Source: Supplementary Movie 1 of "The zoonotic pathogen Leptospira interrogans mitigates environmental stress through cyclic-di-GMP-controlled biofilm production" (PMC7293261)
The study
The authors grow Leptospira interrogans, the spiral-shaped bacterium that causes leptospirosis, in static liquid culture. They use several kinds of microscopy to describe its biofilm (a community of bacteria in a self-made matrix), and test how biofilm production is regulated and what it does for the bacterium.

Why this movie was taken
It is part of the basic description of biofilm growth over time. Bacteria were seeded at 10^6 per mL in EMJH medium in a glass-bottom dish and kept at 30 °C without shaking. The strain is not given for this movie; it is probably the wild type (serovar Manilae L495). It is one panel of phase contrast, with no stain or fluorescent marker. The methods for time-lapse imaging give a 20X objective, a 413 x 311 µm field, one image every 30 min for 9 days, and a start 12 h after seeding. The exact time span, interval and scale of this file are not stated, and its wide frame may be cropped.

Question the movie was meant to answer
How do the bacteria, and any structures they form, change in arrangement, extent and position on the glass over time?

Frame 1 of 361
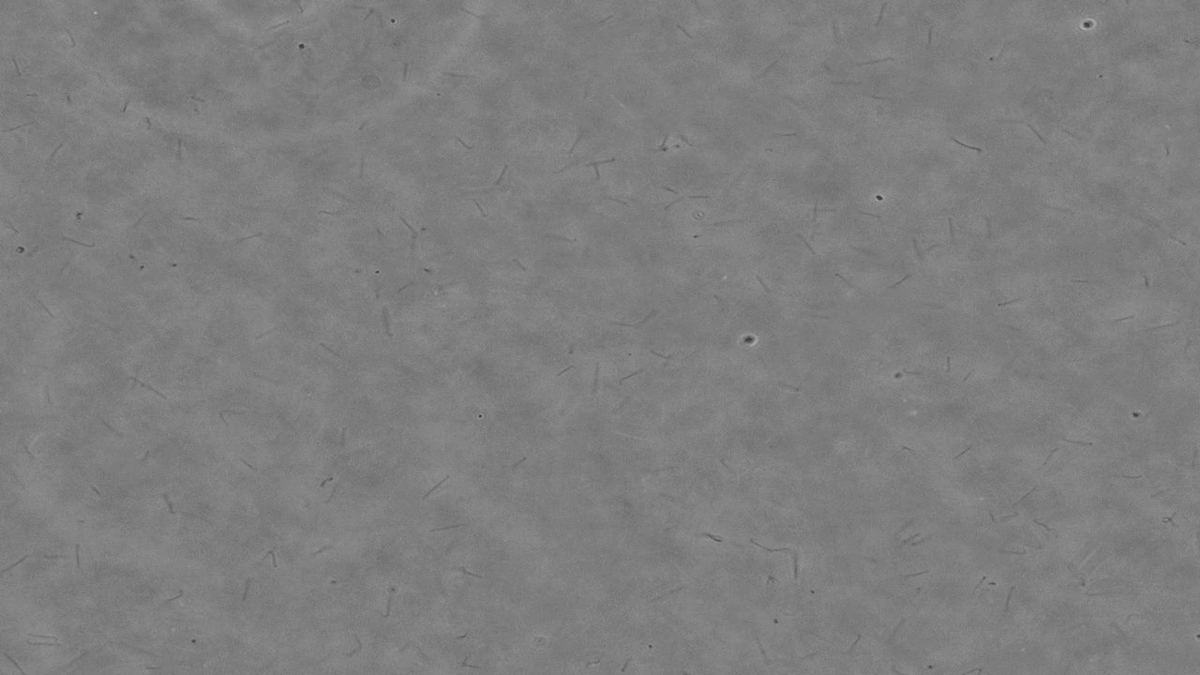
The system is a young static culture of *Leptospira interrogans*, a spirochete whose thin, helically coiled cell body encloses two periplasmic flagella, one anchored near each pole. From other work, these flagella rotate beneath the outer membrane, bending the cell ends into hooks or spirals and driving swimming through liquid and crawling on surfaces [PMC8837006]. The cells live on long-chain fatty acids, which EMJH supplies mainly as the oleate-rich surfactant Tween 80, and double there only about every 15 to 18 hours [PMC13649119]. Leptospires can also attach, aggregate and embed themselves in a secreted matrix; the movie asks how that communal state is built on glass, and whether it stays put.

At present the population is sparse and essentially single-celled. Slender cells lie well apart in every orientation, with no cell-dense cluster or connected network. Some are sharp and others faint, so they probably occupy slightly different heights, some at the glass and some just above it. A few have bent or knobbed ends, which fits flagella-shaped poles, although one frame cannot show who is swimming and who is attached. The few compact, dense bodies could be debris, rounded cells or tiny clumps. Phase contrast reports cell mass here, so thin matrix could go unseen.

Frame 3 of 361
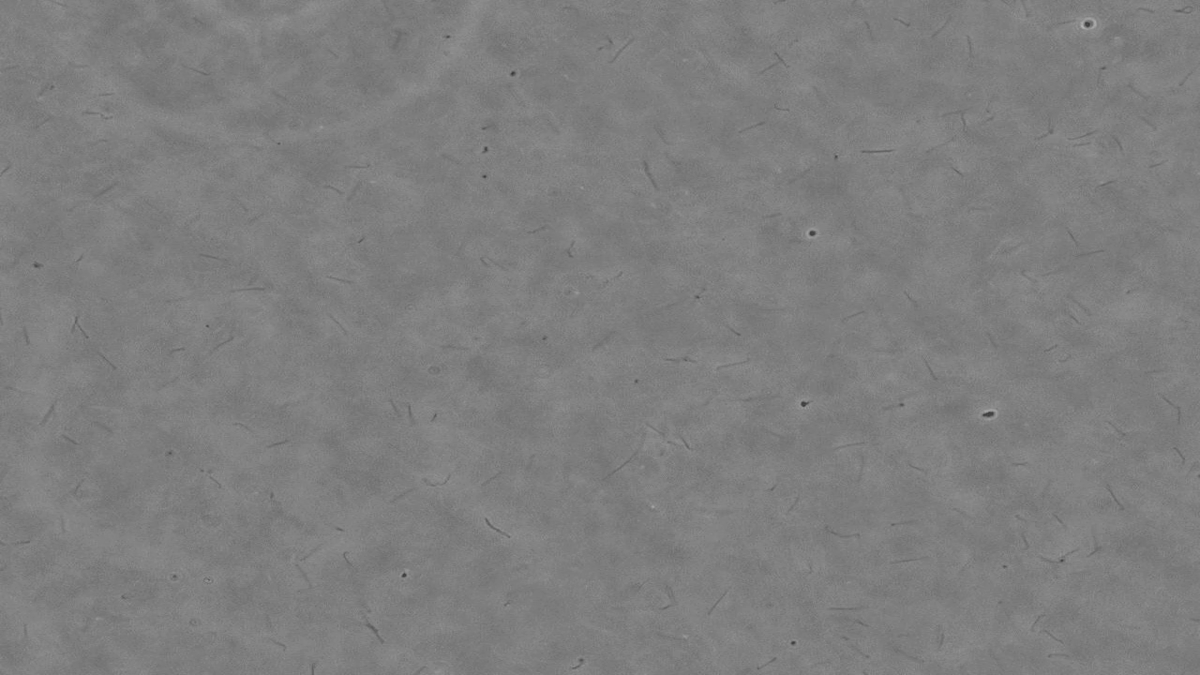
The population is still planktonic: the leptospires visit the glass plane without settling there. Hardly any cell can be matched from one image to the next in place or orientation, yet their density looks much the same, so individuals exchange while the population stays steady. A compact body near the edge of the field keeps its exact place throughout, so the reshuffling is real movement and not a shift of the stage.

Flagella-driven swimming probably contributes, and the bent and hooked cells fit it. However, other compact bodies also change position, and one probably travels steadily across the field, so slow convection or passing swimmers may carry material along. Images this far apart cannot separate swimming from drift. Any attachment must be mostly brief, which weakens my earlier suggestion that some cells were held at the glass. No cell-dense cluster has formed, and too little has changed to show growth.

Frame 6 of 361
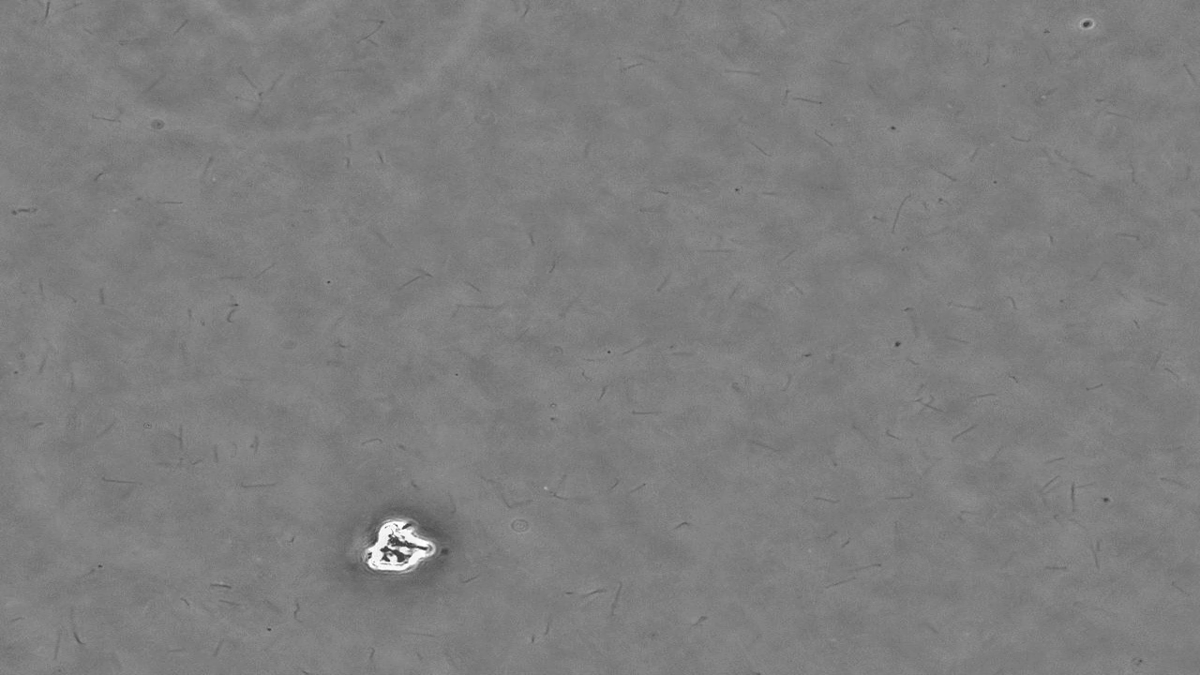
The leptospires remain planktonic, and they have not built the large, highly refractile body that now sits among them. It is absent one image earlier and appears at full size, about two cell lengths across. Cells that take many hours to divide could not grow it locally in one interval, if images are about 30 minutes apart. Nor do neighbouring cells converge beforehand or become depleted around it afterwards. It most likely settled or drifted in as debris or a precipitate of medium components, although phase contrast cannot exclude a preformed clump carried from elsewhere. Its intense brightness reflects thick, refractile material and is not a measure of bacterial number.

Around it, single leptospires keep exchanging positions and orientations at similar density, while the compact body near the field's edge stays put. No cells clearly accumulate on the newcomer yet, so it is not a demonstrated seed for biofilm; whether it stays will be informative.

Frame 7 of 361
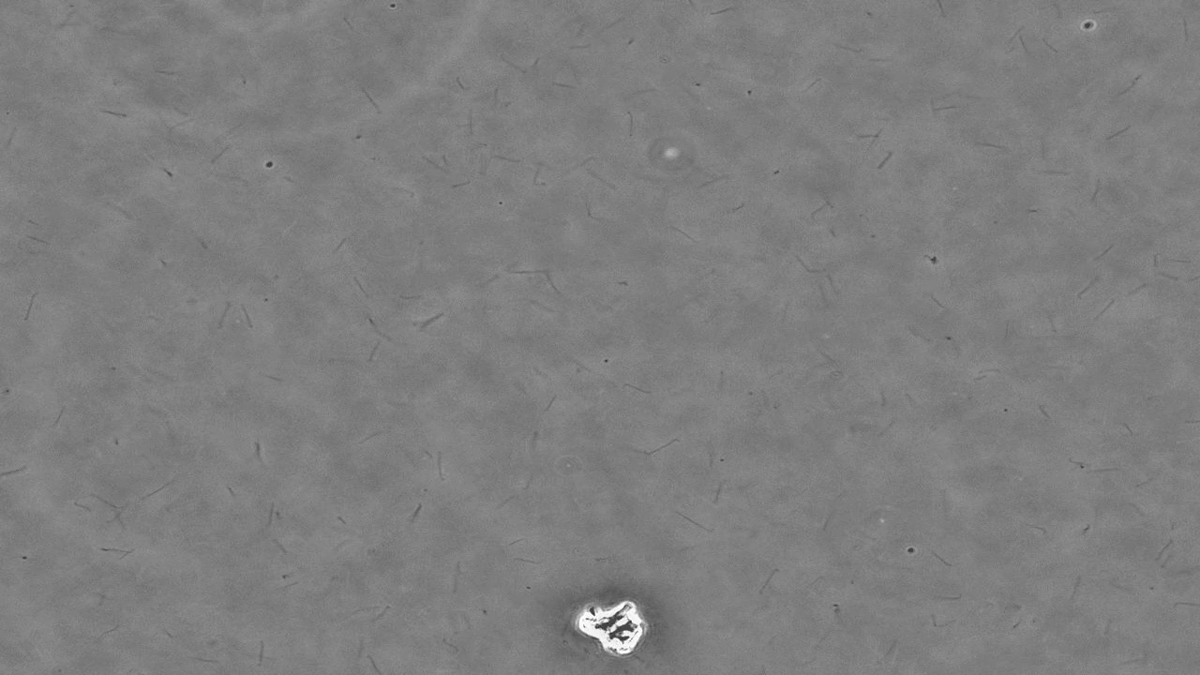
The refractile body has not taken hold on the glass, so it is not a fixed foundation for biofilm. Over this interval it is carried about three of its own widths, or several leptospire lengths, and its projecting lobe now points roughly the opposite way, so it probably turned as it travelled. The compact body near the field's edge stays put, which rules out a stage shift. This corrects my suggestion that the body may have settled: it is at most resting loosely on the glass. Slow convection or fluid disturbance probably carries it, although a push from swimming cells cannot be excluded.

No sheath or trail of leptospires is visible around or behind it, so bacterial adhesion to it remains unsupported. Elsewhere, single cells again exchange positions and orientations without forming a cluster. Their density shows no change clear enough to indicate growth, and the population still looks planktonic.

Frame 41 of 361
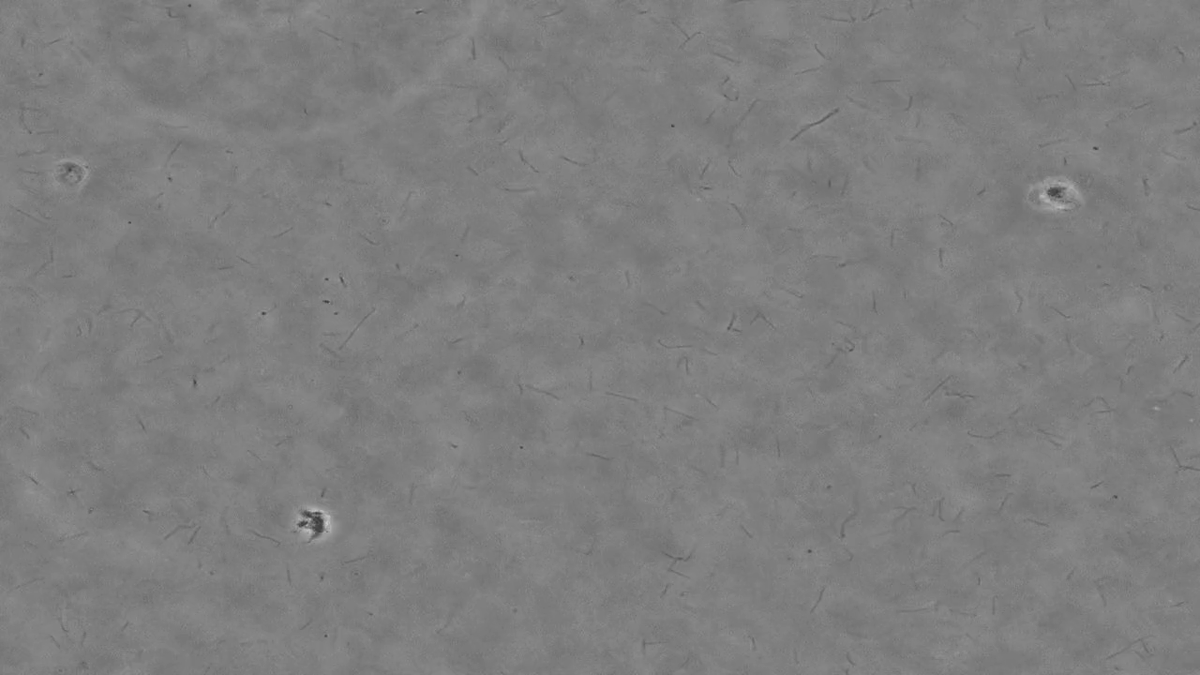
The leptospires are still mostly single cells at the glass, but compact clumps now occur among them, possibly the first step from planktonic life toward a community. Two dark-cored, haloed bodies about a cell length or more across are present now, with a smaller, fainter one. Around the middle of the interval mostly one such clump was in view per image, each time somewhere else and sometimes two-lobed; later, several could share the field and then be gone again. They are therefore mobile or being exchanged with the liquid, not growing in place. Their dark cores fit packed cells better than the earlier refractile body did, so they are probably small aggregates formed by cell-cell adhesion, perhaps with some matrix, although debris remains possible.

The refractile body left almost at once, although similar bright material was later cut off briefly by the field's edge. The compact body near the field's edge, which I had treated as fixed, also disappeared, so its hold was only temporary. Single cells became sparser early on, to about 60% of their starting number, then recovered to slightly above it. Slow division could contribute to the recovery, but so could settling or a focus change. No clump yet anchors a network.

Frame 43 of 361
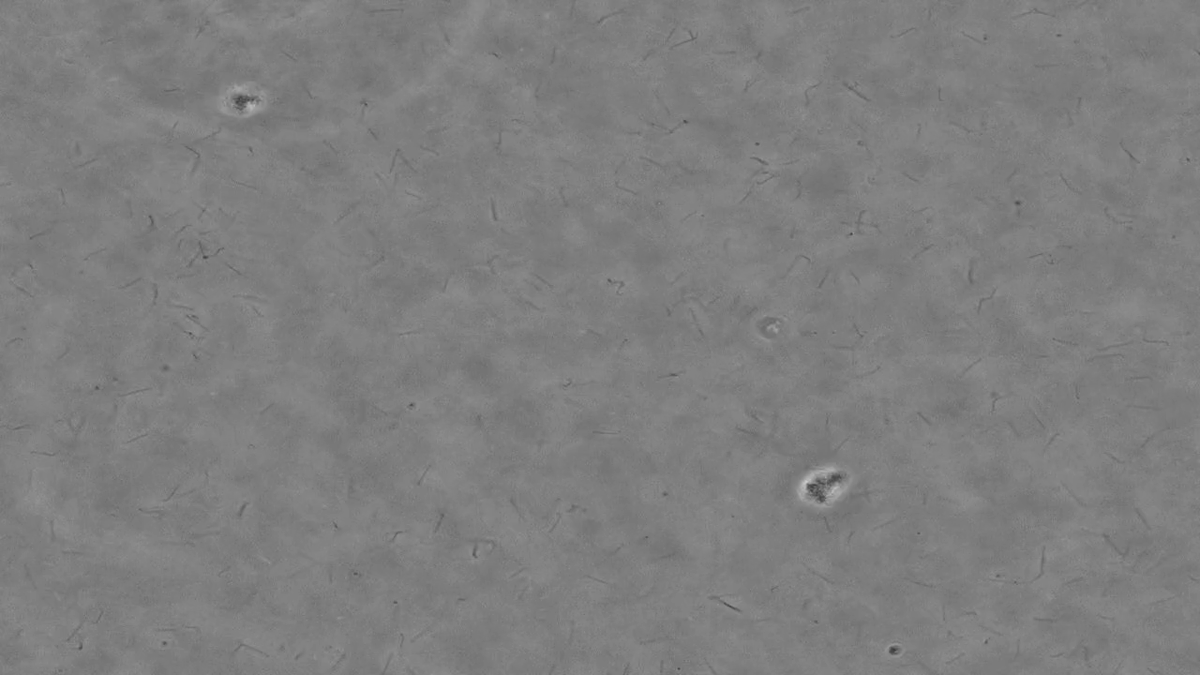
The leptospires now live as two mobile populations, single cells and compact clumps, and neither has settled on the glass. No clump keeps its place from one image to the next. The two larger ones may each have moved a short way in the first step, one with its dark core changing from a single mass to two lobes, which would fit a clump turning over. By the next step both positions are empty, and clumps of different outline lie elsewhere, so I cannot tell travel from replacement. Either way, they probably roll or drift loosely just above the glass, carried by slow convection or perhaps by the swimming of attached cells.

One clump briefly shows thin, cell-like projections around its core, which strengthens the case for bacterial aggregates over debris, though it does not prove it. Single cells keep exchanging at similar density and do not visibly gather around any clump, so local recruitment is not demonstrated.

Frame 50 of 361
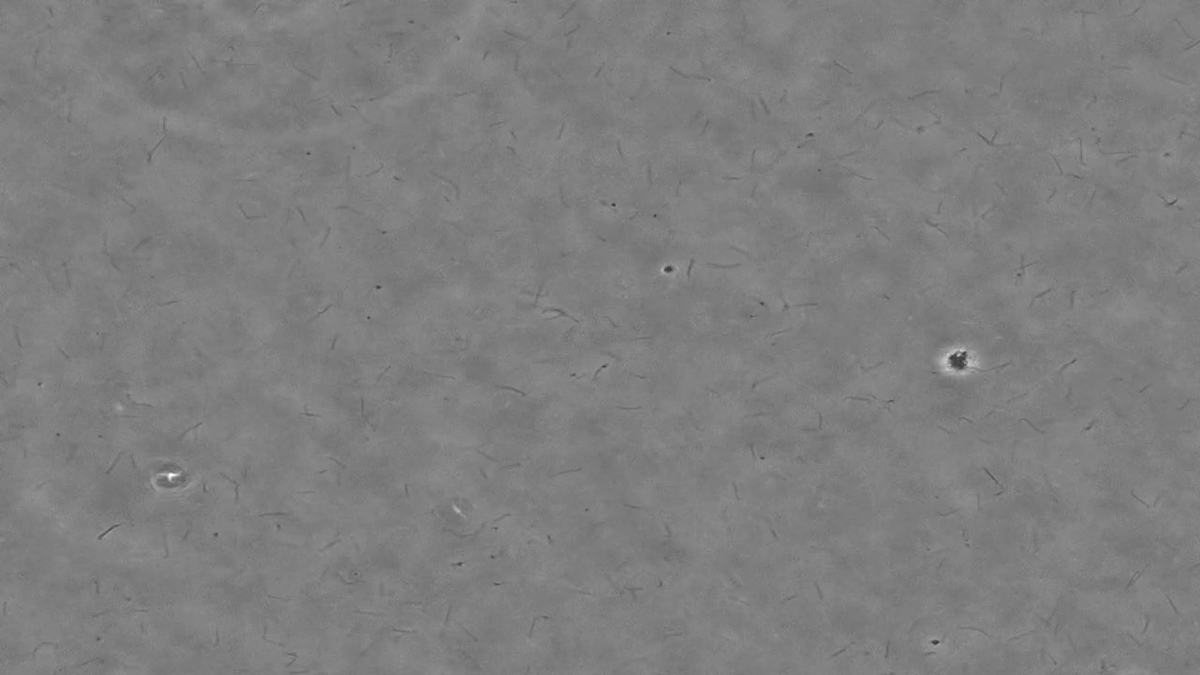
The leptospires continue to exchange loose aggregates with the liquid and have not begun a fixed biofilm on the glass. Clumps pass through in every image, but none clearly holds its place, and their number fluctuates without building up. Several, including the dark-cored one here, carry fine, cell-like projections at their margins. This recurrence strengthens the case for living aggregates, with cells partly embedded and their free ends outside, although medium precipitate with attached cells would look similar. Compact bodies smaller than a cell length also recur, perhaps the small end of a range of aggregate sizes, but no merging or growth can be followed.

A bright-cored, ringed body lies apart from the dark clump. Because height above the focal plane can invert phase contrast, I gave core brightness too much weight when separating the early refractile body from bacterial clumps.

Single cells keep reshuffling at similar density, with no obvious crowding around any clump, so neither clear growth nor surface recruitment is shown.

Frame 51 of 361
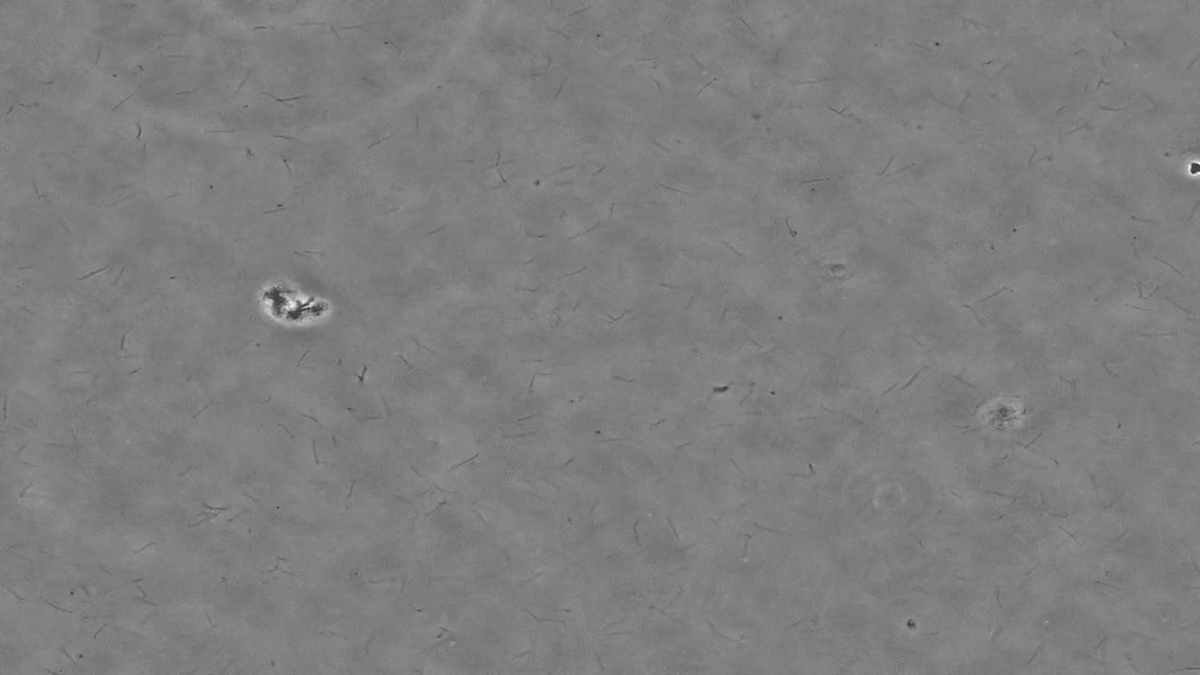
The leptospires' free-floating community now includes a larger, more open aggregate, which has arrived at the imaging plane instead of growing there. It spans roughly two to three cell lengths and was absent from this spot one image earlier, too fast for slow cell division. Nearby single cells show no obvious depletion, so local recruitment is unlikely too. Its dense lobes are joined around a clearer gap, with stiff, cell-like rods projecting from them. This probably reflects small clumps sticking together, perhaps through matrix, although no merging is seen and bacteria coating a precipitate remain possible.

The two earlier clumps have left their positions. A fainter, granular body near the former dark clump's place could be that clump displaced and out of focus, but its identity is uncertain. Single cells still reshuffle at similar density, so aggregation and surface settlement look like separate steps, with only the first evident so far.

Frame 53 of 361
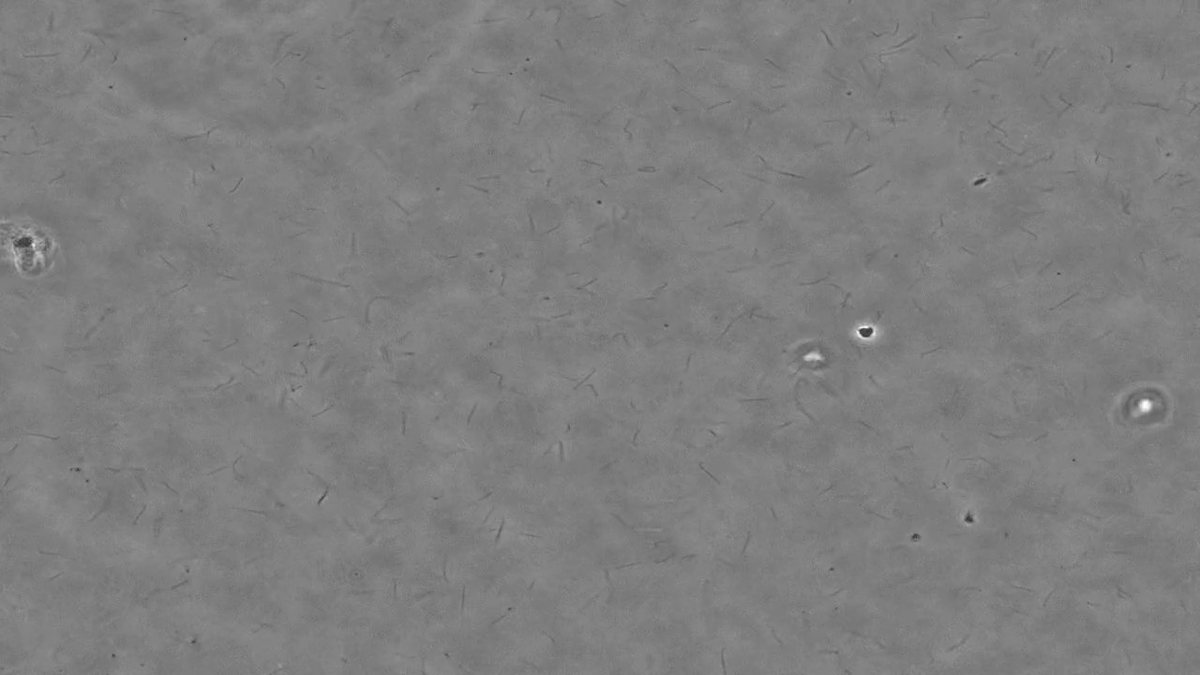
The larger leptospire aggregate apparently holds together as one body while it moves freely over the glass, so its parts stick to each other better than to the surface. A body of similar size and lobed, open structure lies more than two of its own widths away in each successive image, and it is now at the edge of the field. This makes it probably the same aggregate, though gaps this long leave its identity unproven. Its dark lobes rearrange and a paler, granular region comes into view, which fits turning or tilting better than growth. That region may be loosely packed cells in matrix, but precipitate would look similar.

A small dark clump may also move toward the same side, yet the two paths bend differently, so any convection is probably uneven. Two bright-cored, ringed bodies now present probably lie at another height. Single cells still reshuffle at similar density without gathering around the aggregates, so cohesion still precedes any lasting attachment.

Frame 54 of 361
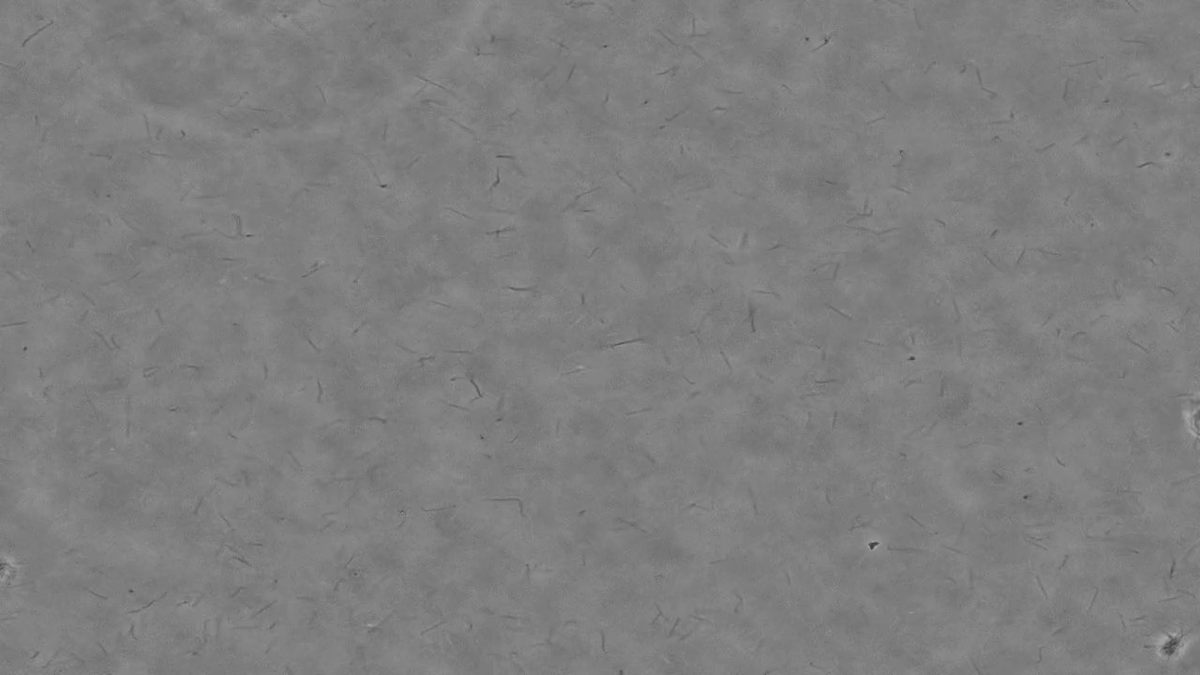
The leptospires' aggregates are still exchanged with the surrounding liquid, and this interval clears all the larger ones from the middle of the field. The lobed aggregate, the dense haloed clump and both bright-cored bodies have left their positions, and granular bodies now lie only at the margins: two cut off by opposite edges and one, with a dark core and ragged outline, near a corner. One edge body lies close to where a ringed body was, so it could be that body carried sideways and brought nearer focus, but its identity is uncertain.

Breakup is a less likely explanation than transport, because no patch of crowded cells or fragments remains where the aggregates were. They leave no visible attached cells behind either, so any contact with the glass was probably weak. One of the two small dark clumps may have shifted a short way while the other left or changed height. Single leptospires reshuffle at similar density, so losing the aggregates has not visibly altered the planktonic population.

